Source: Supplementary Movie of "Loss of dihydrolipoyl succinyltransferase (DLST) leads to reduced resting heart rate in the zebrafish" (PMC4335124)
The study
The authors study schneckentempo (ste), a recessive, embryonic-lethal zebrafish line from a chemical mutagenesis screen for genes that regulate heart rate. They look for the affected gene and for the step of the heartbeat that it influences.

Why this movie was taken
It belongs to the calcium imaging and external pacing experiments. It shows a homozygous ste mutant embryo, 72 hours post-fertilization, injected at the one-cell stage with the calcium dye calcium green-1 dextran (greyscale here; brighter when free cytosolic calcium rises), so calcium and contraction can be followed together. Pulses come from a pacemaker through a KCl-filled glass pipette brought to a heart chamber; the text cites this movie for atrial stimulation. Methods give 80–150 stimuli/min, 1–12 V. Single panel, no labels, clock or scale bar. Recording was at 29.97 frames per second; many file frames are repeats, so real time is uncertain. When stimulation is on is not marked.

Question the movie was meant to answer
How do calcium signals and contractions of the atrium and ventricle behave in a mutant heart without and with external electrical stimulation?

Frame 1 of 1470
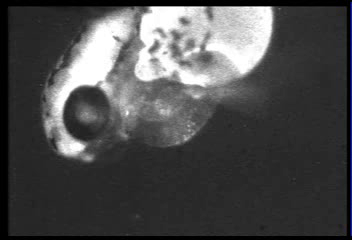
This embryo's heart is a two-chambered pump. Venous blood enters the atrium, which lies beside the yolk, and passes to the ventricle, nearer the head. In zebrafish generally, pacemaker cells at the venous inflow fire spontaneously, and the depolarization spreads through gap junctions across the atrium, pauses at the atrioventricular canal, then sweeps the ventricle. In each cardiomyocyte, depolarization opens L-type calcium channels, cytosolic calcium rises, and the myofilaments shorten, so calcium green-1 should brighten just before each contraction.

A slow heart could fail at several steps: pacemaker firing, conduction, calcium entry and release, or contraction. Pulses to the atrium bypass the native pacemaker. If both chambers follow with calcium rises and beats, the downstream machinery works and impulse generation is suspect; if calcium rises without shortening, the contractile step is.

Here the heart lies between the eye and the yolk, in a bulging pericardial region that suggests fluid build-up, as expected with weak output. Its tissue gives only a modest, patchy signal, far below the dye-rich yolk and brain, and no chamber stands out as strongly activated. That fits a heart between calcium transients, but one frame cannot establish diastole, rate or whether pacing is on. A blurred streak reaching the yolk–pericardium border is possibly the out-of-focus pipette.

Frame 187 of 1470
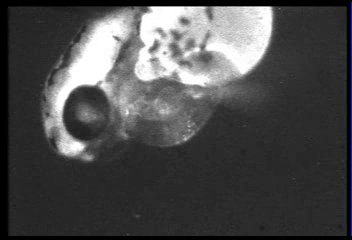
The mutant's heart beats slowly and evenly, and each atrial activation is followed by one of the ventricle. Four beats occur in this interval, spaced about 51–53 file frames (nominally 1.7 s, or 35 per minute). For roughly half of each cycle both chambers lie dim and relaxed, as they do now. Within each beat the atrium beside the yolk brightens and shrinks, the atrioventricular ring then lights most strongly, and the ventricle brightens, narrows and draws the ring toward its outflow while the atrium dims. The ventricular peak follows the atrial one by about 12 file frames (nominally 0.4 s).

This is the normal direction of spread, with a delay at the canal and no dropped beat. Calcium entry or release, contraction and conduction therefore all work at least partly. Moving muscle also concentrates dye, so brightness is not purely calcium. The rate is far under the pacing range, so this is probably the native rhythm, unless playback is strongly slowed.

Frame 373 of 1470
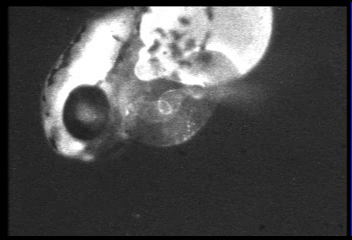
The mutant heart keeps its slow rhythm, and the atrium is now in its active phase again: its wall and the atrioventricular ring are bright while the ventricle stays dim and full. Three complete beats passed in the interval and this is the start of a fourth. They remain about 50–54 file frames apart (nominally 1.7 s), so the rate of about 35 per minute has not changed. Every atrial activation was followed by a bright, compact ventricle with the ring pulled toward it, so conduction is one to one.

The ring is bright from late atrial activation into ventricular contraction. Canal cells probably hold calcium high across the handover, consistent with the slow conduction known there (PMC8558220), but a thick ring seen along its wall would also look bright.

Both chambers return to a dim, relaxed state and rest for many frames before the next atrial transient. Cardiomyocytes clear their calcium well before they are next excited, presumably by SERCA and sodium–calcium exchange, so the wait between beats is set upstream, by how seldom an impulse arrives. Nothing yet suggests pacing.

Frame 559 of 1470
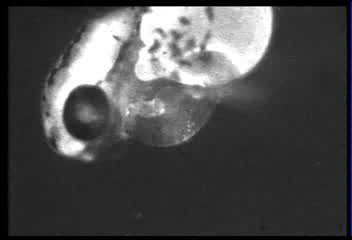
The mutant heart abruptly doubles its rate. One more slow interval of about 50 file frames passes, then the next atrial activation arrives only about 25 frames after the last, and beats keep that spacing (nominally 0.83 s, or 72 per minute). The ventricle is now bright and narrowed at the height of the fifth fast beat, with the canal ring drawn toward its outflow and the atrium dim and expanded.

The order of activation is unchanged. The atrium still brightens first, the ring peaks, and the ventricular wall lights while the chamber is nearly full, so its calcium rise still precedes shortening. Each faster atrial beat reaches the ventricle. The long rest between beats disappears, and excitation now returns almost as soon as the ventricle has refilled.

A switch within a single beat to an even rhythm is what capture by an external pacemaker would look like, and a gradual autonomic speeding-up is unlikely. No stimulus is marked, so onset of atrial pacing is inferred from the rhythm. The nominal rate lies just below the stated 80–150 per minute, which slightly slowed playback would explain. If this is pacing, the atrium, canal and ventricle can all follow a faster drive.

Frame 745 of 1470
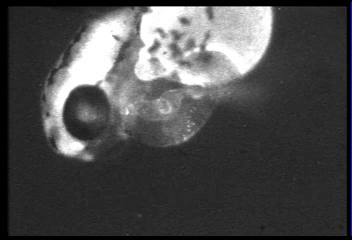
The mutant heart holds the fast rhythm without a dropped beat. Seven beats pass at about 25 file frames each (nominally 0.83 s), and the atrium is now starting the next, with a small, bright outline beside a lit canal ring and a dim, full ventricle. Beat after beat the atrium activates, the ring peaks, the still-full ventricle's wall lights, and the ventricle narrows and then refills.

Conduction is therefore one to one at about twice the earlier rate, with the ventricular peak still some 13 file frames after the atrial one. No conduction block appears, and both chambers recover excitability in time. The beats are much more even than the slow ones were, as expected of an external clock and less so of a pacemaker speeding up by itself.

The ventricle's calcium signal rises roughly a fifth less than in the slow beats and its wall moves slightly less, while the atrial signal is about unchanged. Shorter filling and less time to restore releasable calcium could explain this, although dye crowding by contraction contributes to the brightness. Since the downstream machinery follows a faster drive, scarce native impulses become the more likely cause of the slow heart.

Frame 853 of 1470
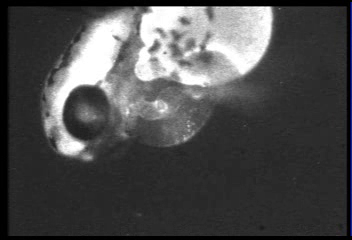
The mutant heart continues the fast, even rhythm, and the ventricle is now beginning to narrow in the fifth beat of this interval, with the canal ring and ventricular wall bright. Beats are still about 25 file frames apart (nominally 0.83 s), and every one passes from atrium through the canal to the ventricle.

The ventricular cardiomyocytes clear calcium, relax, refill and are re-excited within each short cycle, with hardly any resting phase. Their calcium signal returns to its low level before each new rise, so it does not visibly build up under the faster drive, and no alternation of strong and weak beats appears. Recovery of excitability in the ventricle and canal is therefore fast enough for about twice the native rate.

The evenness fits continued capture by the pacemaker. The fast spacing is also slightly under half of the earlier slow spacing, so this is probably not the same native pacemaker with every second impulse having been blocked before. Stimulation remains unmarked, so capture is still an inference.

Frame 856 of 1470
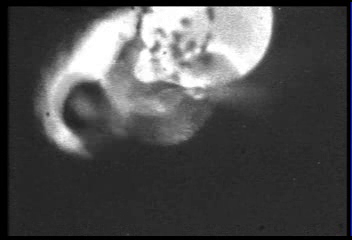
The embryo's body moves abruptly here, and this is not a heartbeat. Within three file frames, nominally 0.1 seconds, the head swings and rolls out of focus while the yolk stays in place, and the pericardial sac and heart are dragged along. Such speed fits a skeletal-muscle twitch of the trunk or neck rather than cardiomyocyte shortening, although a mechanical push cannot be excluded.

One possible cause is a pacing pulse spreading beyond the heart and exciting nearby muscle or nerves. Tissue at the yolk–pericardium border, where the suspected pipette lies, now shows a sharper ring-like outline, perhaps because it is being pressed or pulled. A spontaneous or touch-evoked movement is equally plausible, so the twitch does not show that stimulation is on.

The ventricle and canal blur into one streak, so their calcium and contraction cannot be judged at this moment: changed brightness could come from movement and defocus alone.

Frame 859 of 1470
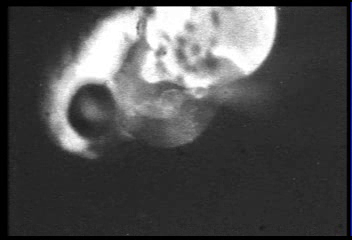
The twitch is reversing: the mutant's head rolls back until the eye is round and sharply outlined again, and this time the yolk shifts along with the head, so the whole front of the embryo is moving. Within a nominal 0.1 seconds of the first swing, this fits a brief skeletal-muscle contraction followed by relaxation and elastic recoil, although a nudge from outside would look similar. The small ring at the yolk–pericardium border and the blurred streak beside it move less than the body, so the pipette, if that is what the streak is, may be resting against this tissue.

The heart is carried along. The canal patch that was bright has softened, the ventricle is dim, and a thin arc of probable atrial wall shows beside the yolk. Cardiomyocytes may be clearing calcium after the last beat, but the shift in focus could produce the same fading. One twitch and recoil still does not show that stimulation is on.

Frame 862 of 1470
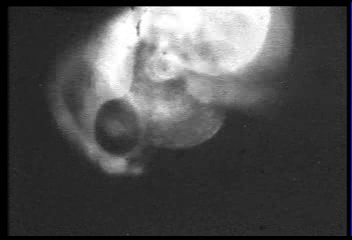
The embryo is still moving, now in a new direction: the head bends toward the heart and rolls, carrying the eye about half its width toward the pericardial sac as its outline narrows from round to oval. I therefore correct my previous note: this was not simply a twitch recoiling to rest but part of a rapid series of swings. Repeated bending within a nominal 0.2 seconds suggests successive skeletal-muscle contractions, perhaps an escape-like struggle, though pushing by the pipette could also do this. Faint second contours beside the head and yolk may be tissue exposed by the roll or two positions blended in one frame.

The pericardial sac is displaced and the small ring at the yolk border is no longer distinct, while the blurred streak remains, so contact between pipette and tissue may have changed. A diffuse bright patch persists in the heart region, but chamber boundaries are lost and it cannot be read as a calcium transient. Neither capture nor the start of pacing can be inferred.

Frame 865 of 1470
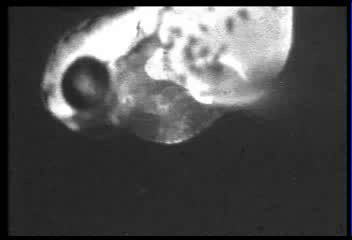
The embryo's head swings back away from the heart and holds its new position for at least a frame or so, so this burst of movement has paused. The eye is large and almost round again, the brain has a crisp edge, and the yolk turns a different face toward view, with dark spots that are probably melanophores. Head and yolk turned together, so the whole front of the body rolled as well as straightening. Skeletal muscle could do this, but so could handling by the experimenter or a cut in the recording, and my escape-like reading is now less secure.

The yolk has swung out over the place where the blurred streak lay, so the two cannot be told apart and nothing here decides whether the streak is a pipette.

The pericardial sac still bulges, and its outer wall is distinct again. Inside, cardiac tissue shows only patchy signal near the canal and a faint arc beside the yolk, possibly atrium. No chamber is clearly activated, but the changed angle prevents comparison with earlier calcium levels, and pacing status remains unknown.

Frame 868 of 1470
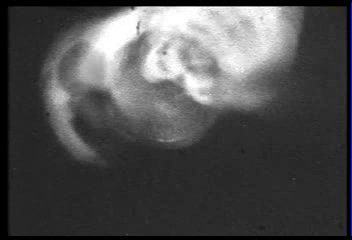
The embryo's pause was brief: its head rolls again, nominally within 0.1 seconds. The single large, nearly round eye is replaced by two dark areas with paler tissue between them, and a bright band of head tissue extends further down past the lower one. Probably the head has turned about its long axis so that both pigmented eyes show, though one frame blending two positions could look similar.

The yolk lobe beside the heart and the lower pericardial wall stay almost in place while the far yolk blurs and shifts outward, so the head turns more than the sac. Renewed skeletal-muscle contraction would explain this, but a push on the embryo remains possible, and nothing ties the movement to a pacing pulse.

In the swollen sac the heart is only a diffuse haze, and the patchy canal signal has softened. With this roll and blur, that loss is not evidence of calcium clearance, and neither beating nor capture can be judged.

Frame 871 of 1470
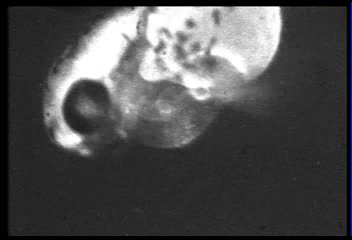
The embryo rolls back onto its side within about two file frames (nominally under 0.1 seconds), then holds that pose. The two dark areas give way to one round, sharply bordered eye, which supports the earlier reading of a head roll exposing both eyes. Such a fast return to nearly the starting posture fits skeletal-muscle relaxation and elastic recoil in an embryo held by its mount, although release of an outside push would look the same.

The yolk's melanophores, the small ring at its border with the pericardium and the blurred streak all reappear as the yolk swings back from over them. The streak lies almost where it did before, so it was probably only covered, and it could still be an out-of-focus pipette.

The heart is readable again: the atrioventricular canal shows as a small, modestly bright ring within a faint, rounded chamber outline, and neither chamber is strongly lit. The cardiomyocytes are probably between transients, so the heart survived the movement structurally, but one view shows neither rhythm nor capture.

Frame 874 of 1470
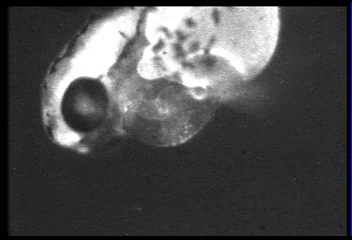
The embryo has almost come to rest: eye, brain, yolk and pericardial sac shift together by only a sliver, with no new bend or roll. This looks like settling after the burst, with skeletal muscle relaxed or any outside push released. The skin over the head and small bright points on the lower pericardial wall become crisper as blur and focus settle, so the points are probably dye-holding cells of the sac's lining rather than new calcium signals.

The heart rests at the moment when the fast rhythm would have produced another beat. The last clear canal peak came just before the movement, and at 25 file frames per beat the ring should now be close to its brightest, yet it is only modestly bright and both chambers stay dim and uncontracted. The fast drive has therefore stopped capturing the heart or been shifted in time. The movement may have displaced a pipette from the atrium, or stimulation may have been switched off or the embryo handled; a beat hidden by the blur could also have reset the rhythm. A longer rest is needed to tell.

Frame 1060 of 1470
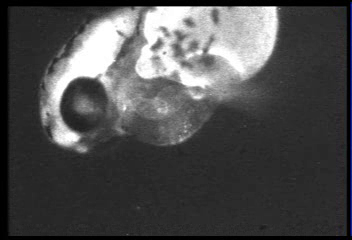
The mutant heart has fallen back to its slow rhythm. After the movement both chambers rest for a long pause: the first clear beat comes about 73 file frames (nominally 2.4 s) after the last fast one. Two more beats follow, about 56 and 51 frames apart, so the rate is again near 35 per minute. In each, the atrium brightens first, the ring becomes intensely bright, and the ventricular wall lights before it narrows. Now the ventricle lies relaxed and its calcium signal is low.

Return to the original rate and to long rests fits loss of external drive and a slow native pacemaker taking over. The opening pause exceeds any gap between the slow beats, as would be expected if fast driving had briefly suppressed the pacemaker cells, an effect known in mammals, although a beat hidden during the movement cannot be excluded.

Canal conduction and ventricular calcium handling survived the disturbance, so neither can explain the slowing. The heart waits because no atrial activation arrives. The embryo's head and yolk stay still, so the skeletal-muscle movements have not recurred.

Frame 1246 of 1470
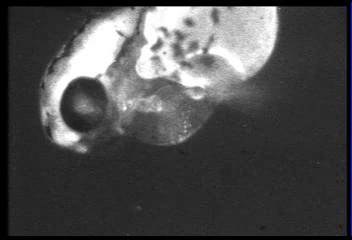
The mutant's ventricle is contracted again: it is narrowed, with the atrioventricular canal drawn toward the outflow and the atrium expanded and dim. This is the fourth beat of the interval. Beats are about 51–53 file frames apart (nominally 1.7 s, 35 per minute), so the slow rhythm that followed the movement is stable and matches the rate at the start of the movie.

Each beat begins with a small, bright atrium and an intense canal ring beside a full ventricle, and the ventricle follows about 12 file frames later (nominally 0.4 s). Conduction remains one to one and takes about as long as at the fast rate.

The ventricular wall is dimmer now than a few frames ago, although the chamber is at its narrowest. The calcium signal therefore peaks slightly before maximal shortening, and cardiomyocytes have begun clearing calcium while the myofilaments are still shortened. Both chambers then rest for about half the cycle. With transmission and contraction intact, the long wait again points to infrequent impulses. The embryo's body stays still, and nothing suggests that pacing is capturing the heart.

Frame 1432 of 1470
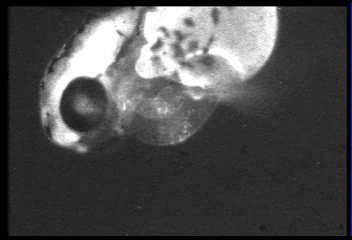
The mutant's ventricle completes three more beats at the slow rate and ends the interval relaxed. It first lets go of the previous contraction and rests full and dim. Three times the atrium then lights and shrinks, the canal ring becomes intensely bright, the ventricular wall brightens before much shortening, and the ventricle narrows with the canal drawn toward the outflow. Spacing stays at about 51–53 file frames (nominally 1.7 s). Now the ventricle has refilled to a faint oval beside an expanded atrium.

In these beats the calcium signal peaks about two file frames before the ventricle is narrowest and has largely fallen before it has refilled. Cardiomyocytes thus remove calcium while the myofilaments are still shortened. A short lag of this kind is normal: in wild-type larvae of this age maximal shortening follows the calcium peak by about 17 ms (PMC8771564).

Excitation–contraction coupling and relaxation work in the ventricle to near the movie's end. The rate has not drifted since the movement, as expected of a native slow pacemaker, but a pacemaker defect remains inference because no wild-type heart is shown.

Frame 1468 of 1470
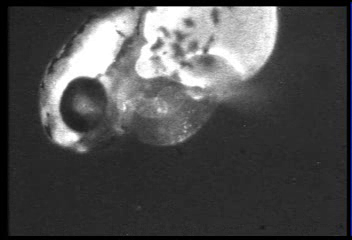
The mutant heart completes one last beat, about 50 file frames after the one before. From rest, the atrium activates first, with a small, bright outline and a bright canal ring while the ventricle is full and dim. The ventricular wall and canal then light as the atrium fades and widens, and the ventricle next narrows, with the canal drawn toward the outflow. It then dims and refills, leaving both chambers at rest. Conduction and coupling are the same as in every earlier beat, fast or slow.

Atrial activation to rest takes nominally about 0.8 seconds, and no new atrial transient has started 1.0 second after the first was seen. The heart thus spends about half of a 1.7-second cycle waiting. If the clock holds, the rate is near 35 per minute and well under the pacing range. That fits a slow spontaneous rhythm and, probably, weak impulse generation rather than failed conduction or contraction. The steady spacing since the body movement argues against occasional missed capture, but altered playback speed would change the absolute rate, and the pacemaker defect remains an inference.

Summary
The mutant heart works as two chambers activated in series. Atrial cardiomyocytes raise calcium and shorten, excitation passes the atrioventricular canal, and the ventricle follows about 12–13 file frames later (nominally 0.4 s). The ventricular wall brightens while the chamber is still full, then narrows and draws the canal toward the outflow. Every clear beat in the movie (nominally 49 s) has this order, one ventricular beat per atrial beat.

The rate has three phases. From the start to about frame 427 (14 s) beats come about every 52 file frames (nominally 1.7 s, 35 per minute), and the chambers rest for about half of each cycle. Between frames 427 and 452 the interval drops in one step to about 25 frames (0.83 s, 72 per minute) and stays there, very evenly, until about frame 850 (28 s). Frame 745 shows the atrium active in this fast phase. At about 28.5–29.2 s (frames 853–874) the embryo's head bends and rolls repeatedly, hiding the heart; skeletal muscle or handling could cause this. The heart then rests, its first clear beat coming about 73 frames (2.4 s) after the last fast one. It returns to 35 per minute until the end. Rest, as in frames 1 and 1468, shows that cardiomyocytes clear their calcium, presumably through SERCA and sodium–calcium exchange.

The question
The movie largely answers this. At the slow rate, which is probably the unstimulated rhythm, both chambers show calcium rises and contractions in atrium-to-ventricle order. At about twice that rate, both chambers follow every beat, with nearly the same conduction time, full calcium decline between beats and no block or alternation. Conduction, excitation–contraction coupling and relaxation are therefore largely functional, leaving impulse generation the likeliest weak step, by inference.

That the fast phase is atrial pacing is also inferred. Stimulation is unmarked, and the blurred streak that may be the pipette is present before, during and after it. The evidence is the switch within one beat, spacing about three times more even than in the slow phases, a period slightly under half the slow one (which argues against release of a native 2:1 block), and return to the same slow rate. The nominal 72 per minute lies just below the stated 80–150, so playback may be slightly slow. No wild-type heart is shown, so the movie does not itself establish how slow this heart is compared with normal.

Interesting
First, the long gap after the fast phase (nominally 2.4 s, against at most about 1.9 s between the slow beats) may be suppression of the pacemaker by fast driving. Confidence is moderate to low, because a beat could be hidden by the movement. Pacing mutants and siblings for set times with logged stimuli and measuring the recovery pause would test whether mutant pacemaker cells recover abnormally slowly.

Second, the ventricular calcium signal rises about a fifth less in the fast phase, while the atrial signal hardly changes, and in both phases the ventricle is narrowest about two file frames after its calcium peak. Confidence is moderate in both observations, low that either is abnormal: wild-type larvae also shorten maximally after the calcium peak, by about 17 ms at this age (PMC8771564), and brightness includes dye crowding. Ratiometric calcium and wall-motion traces at matched paced rates in mutants and siblings would show whether they differ.

Third, the body movement coincides with the end of the fast rhythm. It may have dislodged the pipette, or stimulation may have been stopped or the embryo handled at that moment. Confidence in the coincidence is high, in its cause low. Synchronized stimulus logging and paralysis with α-bungarotoxin would separate these.

